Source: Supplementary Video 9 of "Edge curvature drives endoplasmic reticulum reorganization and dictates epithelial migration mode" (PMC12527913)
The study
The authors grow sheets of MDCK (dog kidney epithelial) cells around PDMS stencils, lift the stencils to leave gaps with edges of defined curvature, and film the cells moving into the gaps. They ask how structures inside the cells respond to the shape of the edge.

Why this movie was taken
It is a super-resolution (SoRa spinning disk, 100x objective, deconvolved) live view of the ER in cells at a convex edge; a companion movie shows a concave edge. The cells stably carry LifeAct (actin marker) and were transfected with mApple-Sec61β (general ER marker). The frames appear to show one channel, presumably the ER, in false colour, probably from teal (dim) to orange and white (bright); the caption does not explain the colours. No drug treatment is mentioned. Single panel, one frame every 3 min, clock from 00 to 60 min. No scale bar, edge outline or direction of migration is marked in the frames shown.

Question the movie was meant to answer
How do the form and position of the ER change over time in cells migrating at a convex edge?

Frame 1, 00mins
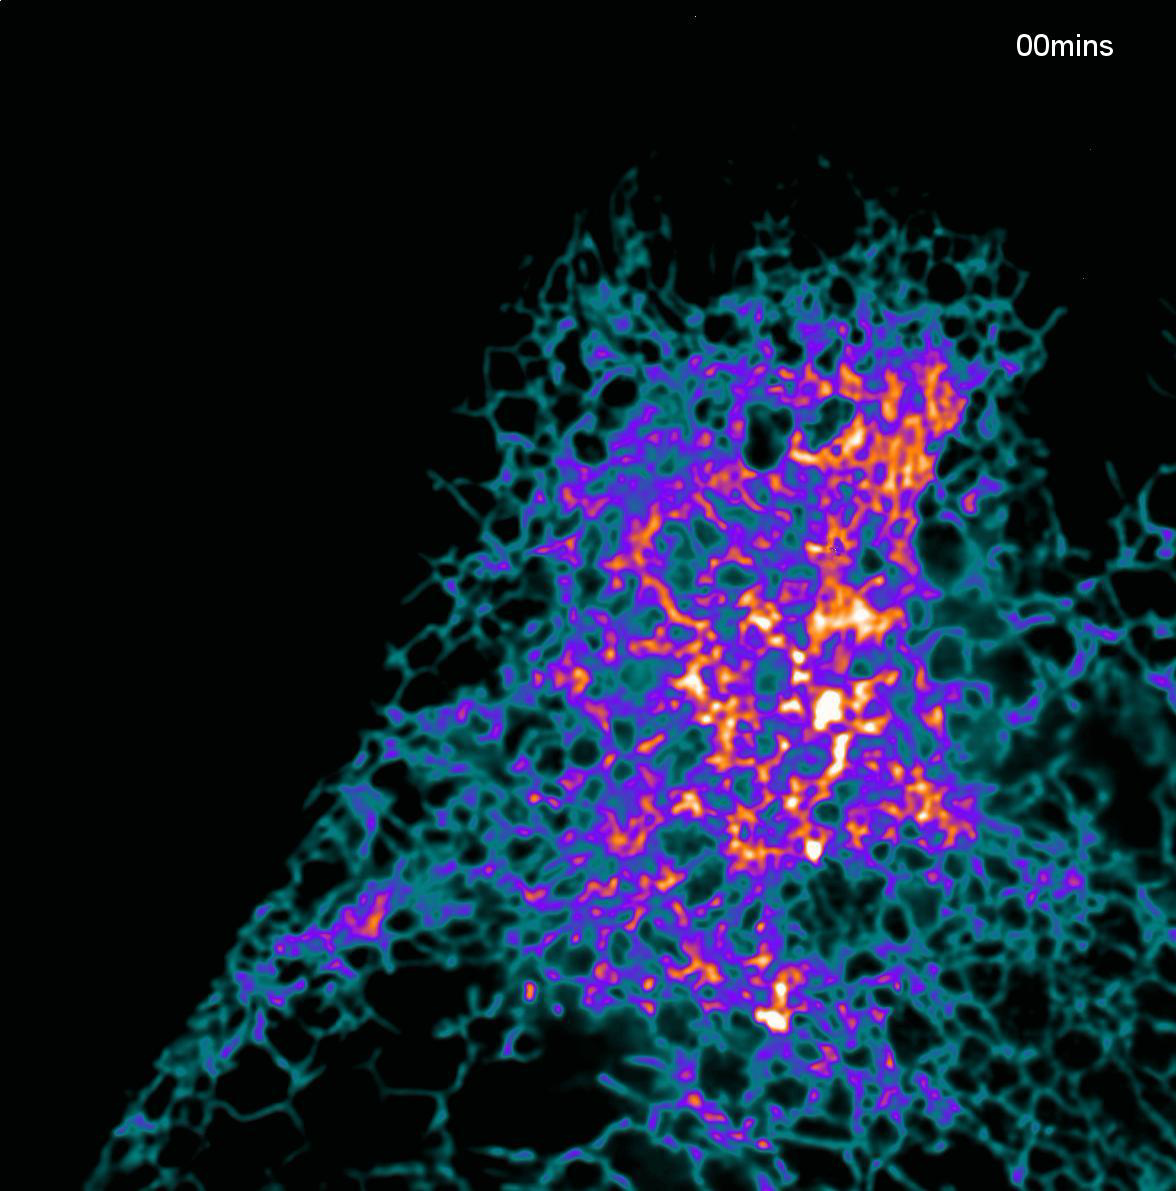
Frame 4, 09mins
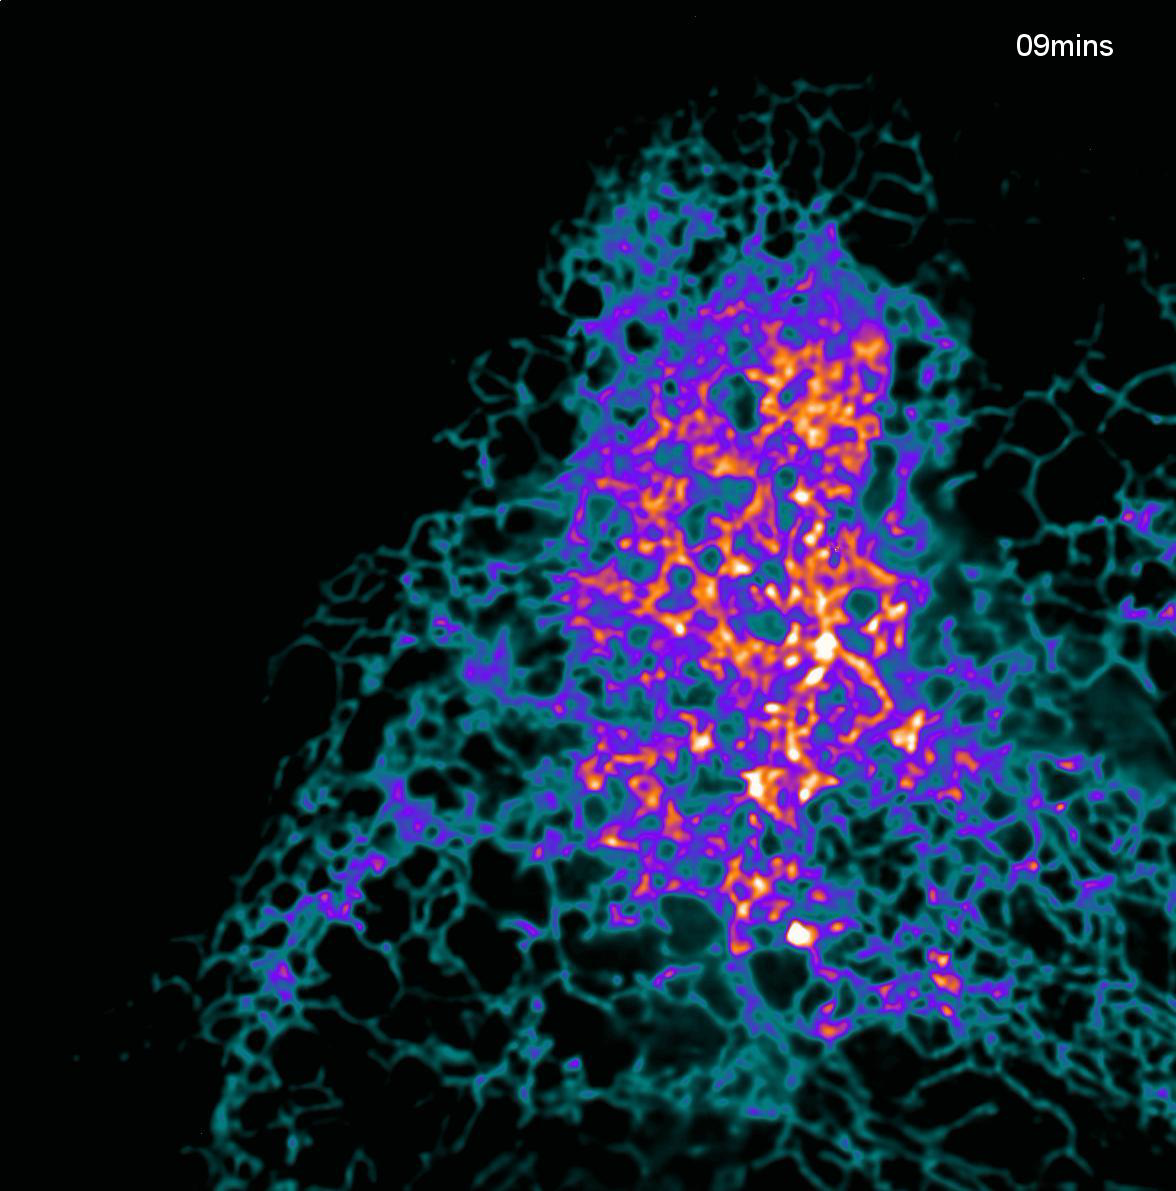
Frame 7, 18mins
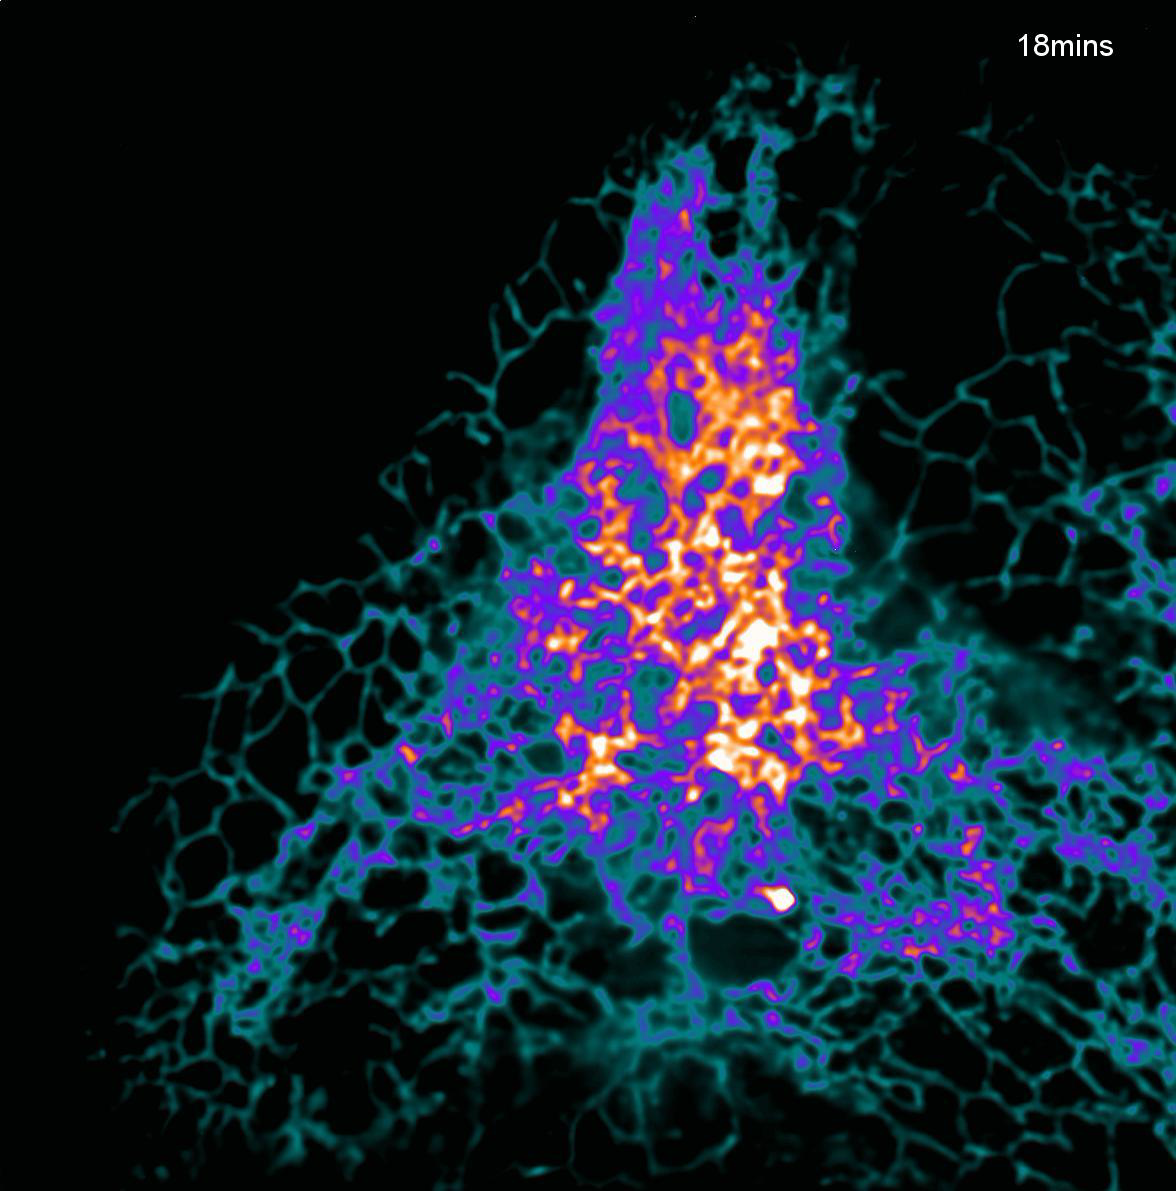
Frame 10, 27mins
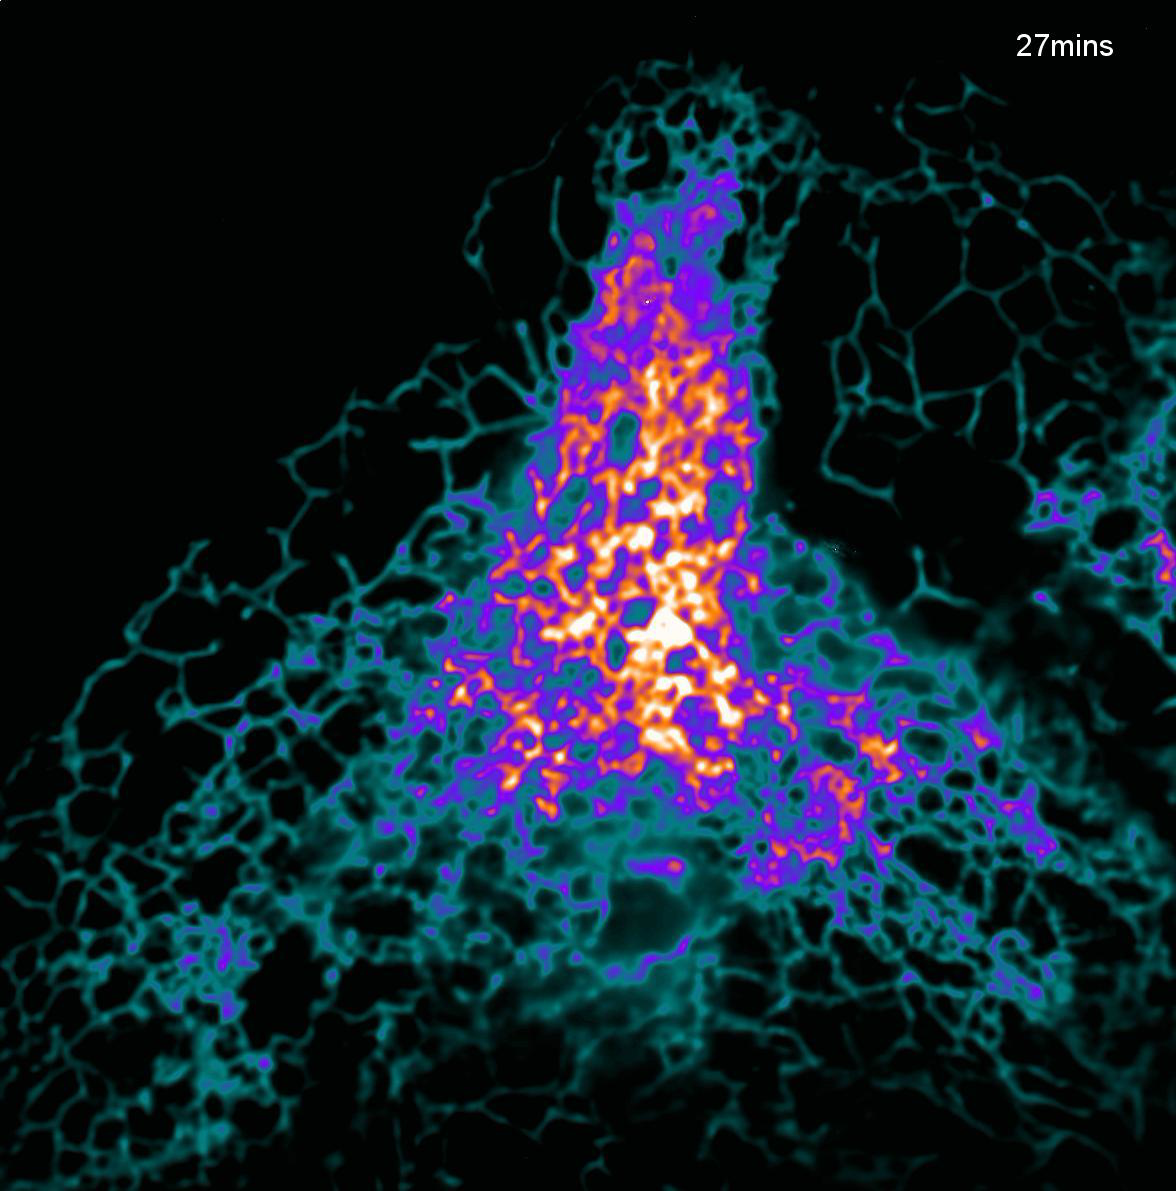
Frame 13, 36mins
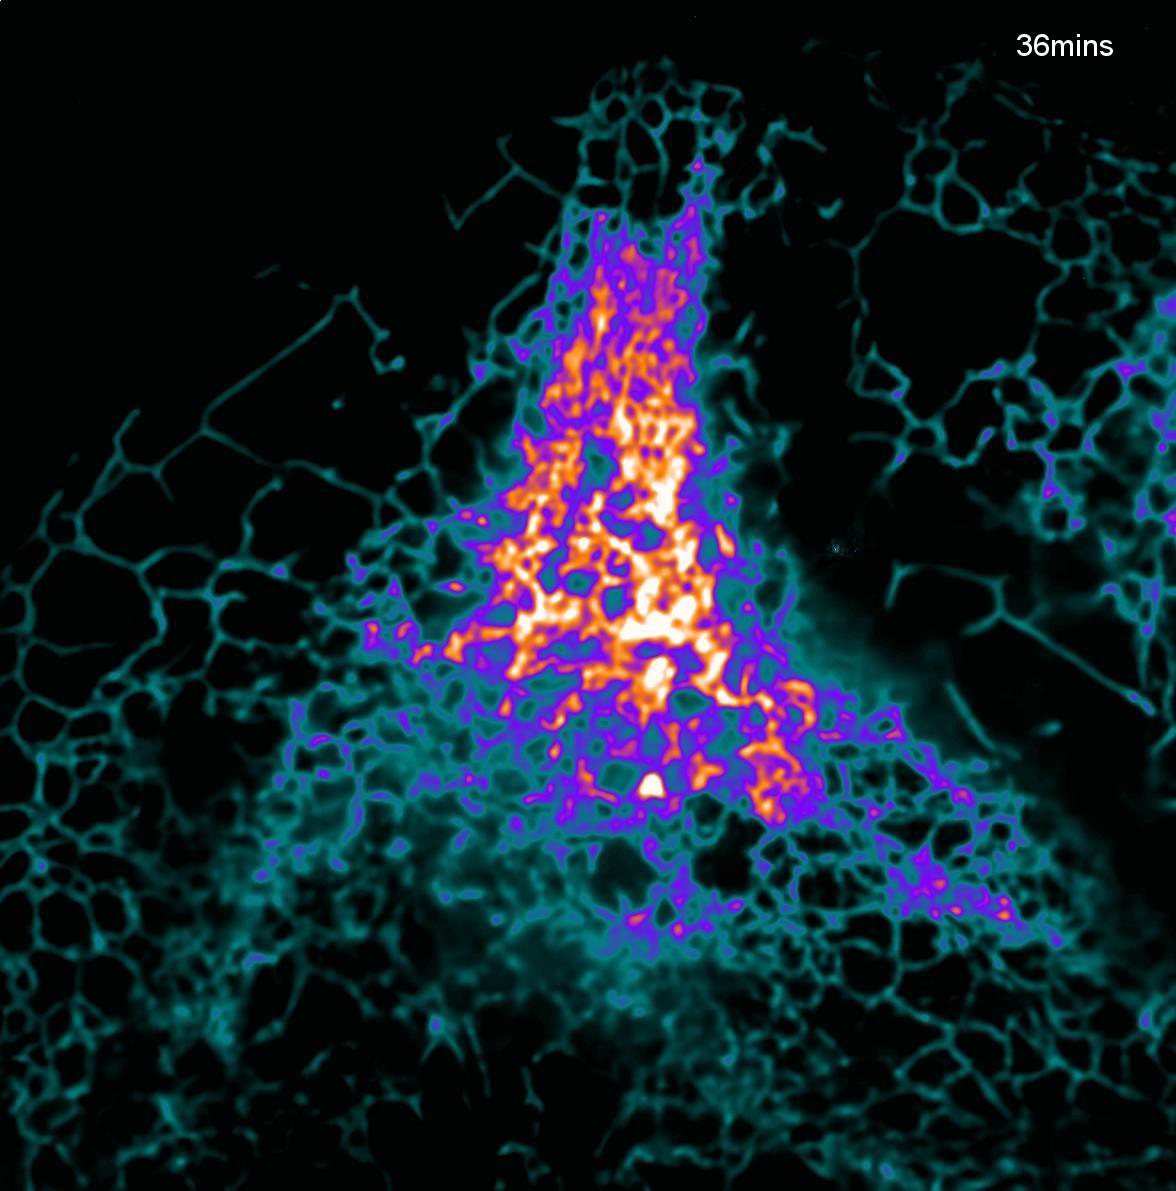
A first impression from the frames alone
A straight, taut-looking ER border breaks into lobes before the flank spreads. At 0-3 min the ER ends along a nearly straight diagonal border, with tubules running beside it. By 6-9 min a free tubule points outward and the border breaks into lobes, one stretch extending and another withdrawing. Broad spreading comes later. Established work on MDCK gaps links actin cables with some edge shapes and lamellipodia with convex ones. Inference: a cable-like or otherwise tense stretch of edge may be switching to lamellipodial crawling within one cell, so ER form could follow the local edge state more than the stencil's overall curvature.

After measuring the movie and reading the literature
ER border lies inside an actin-rich margin
In one filmed cell a straight boundary of the internal membrane network becomes ragged within minutes, but a published actin image matched to the first frame shows a ruffled actin margin several micrometres outside that boundary, which speaks against a taut cell edge giving way to crawling.

The test that matters most cannot be run: no LifeAct time series is supplied for this cell. Everything about the main movie rests on one flank of one cell.

The observation is partly right. At 0 min the lower left border of the endoplasmic reticulum (ER) is straight, 7.5-8.1 px rms in 6 of 6 settings at thresholds 30-40; at 3 min it is already about 15 px. The rise is seen in 7 of 9 settings; two at a higher threshold do not show it. The upper flank was never as straight and shows no consistent increase. The cell body also shifts upward by about 52 px in 6 min. After correcting for that shift, the 6 min advance at row 840 drops from 37 to 15 px, while the withdrawal at row 1100 persists, 135 to 202 px over 9 min. An outward tubule at 6 min is plain. Much of the early "extension" is therefore movement of the whole cell or stage.

The interpretation is not supported. Extended Data Fig. 5e shows this cell with LifeAct at 0 min. In that one frame, actin signal extends roughly 3-6 um beyond the ER border, by eye, to a ruffled margin, with no continuous bundle along the border. This meets the first reader's own refutation. Later ER advance by 21 min at row 940 is about 2.3 um after correction, or 4.4 um raw, on my estimated scale; that it fills the pre-existing margin is inference.

One dual-channel LifeAct movie, Video 6, gives a related event. Its actin edge stays put while the ER edge moves out 9-20 px in 11 of 11 settings, and ER roughness rises from about 3-5 to 9-10 px while actin roughness stays at 2-3 px. Against independence, ER and actin positions co-vary (r 0.53-0.76) and so do their 3 min steps (r 0.35-0.60). The ER partly follows the edge.

The margin in the figure may belong partly to an untransfected neighbour, which would make the straight border a junction or overlap. An internal bundle is also possible. Neither can be tested here.

The source already shows tubules growing and retracting at convex fronts, and shows local Rac1-driven protrusion making ER tubular in activated but not nonactivated regions (Fig. 3f,g). Mixed cables and lamellipodia along gap edges are established. What remains new is the timing and shape of one border in one cell. I read it as ordinary tubule remodelling, probability 0.6.

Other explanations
(1) Taut, cable-like outer edge switching to lamellipodium: needs a bundle on the border at 0 min and its loss; the one available LifeAct frame shows a ruffled margin outside instead. No actin time series, so not fully excluded. 0.05. (2) The lower border is a junction or overlap with an untransfected LifeAct neighbour, and later ER spreading is cryptic protrusion: the bright green cell at lower left allows it; no junction marker. 0.2. (3) An internal arc or microtubule bundle holds the ER straight and is released: ER strands run along the border at 0 min, nothing visible in the small panel, no microtubule channel. 0.05. (4) Whole-cell shift or stage drift plus tracking and threshold effects make most of it: explains much of the early advance, but not the withdrawal of the lower end or the outward tubule. 0.1.

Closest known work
Nearest: PMC12527913 (opened; source). Same: tubules grow and retract at convex fronts, and locally induced protrusion turns ER tubular inside one cell while a nonactivated region does not change (Fig. 3f,g), so local edge state acting on ER is already shown. Left as new: only the timing and shape of one flank border, in one cell. PMC4510701 (opened): cables continuous between negative and positive edges, lamellipodia along the whole edge, weakened cable linked to lamellipodia; actin only, no ER. Abstracts only: PMC7810754 (lamellipodia and discontinuous cables coexist during extrusion; no ER); PMC7090928 (ER tubules extended by motors and microtubule tips; no gap edge); PMC11494354 (ER network as tension-driven shrinking plus new tubule growth; no edge).

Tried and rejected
First border trackers failed or jumped; replaced by background-connected mask and checked over 9 settings. My earlier statement that drift cannot matter was wrong: shift correction removes over half of the 6 min advance at row 840. My earlier Video 6 figure of 15 px ER roughness came from single frames (actin roughness there 1.9-6.8 px); averaged over 45-55 min it is 9-10 px. Strong gain did not show the cell edge. Figure pixels were not available to scripts, so margin widths are by eye.

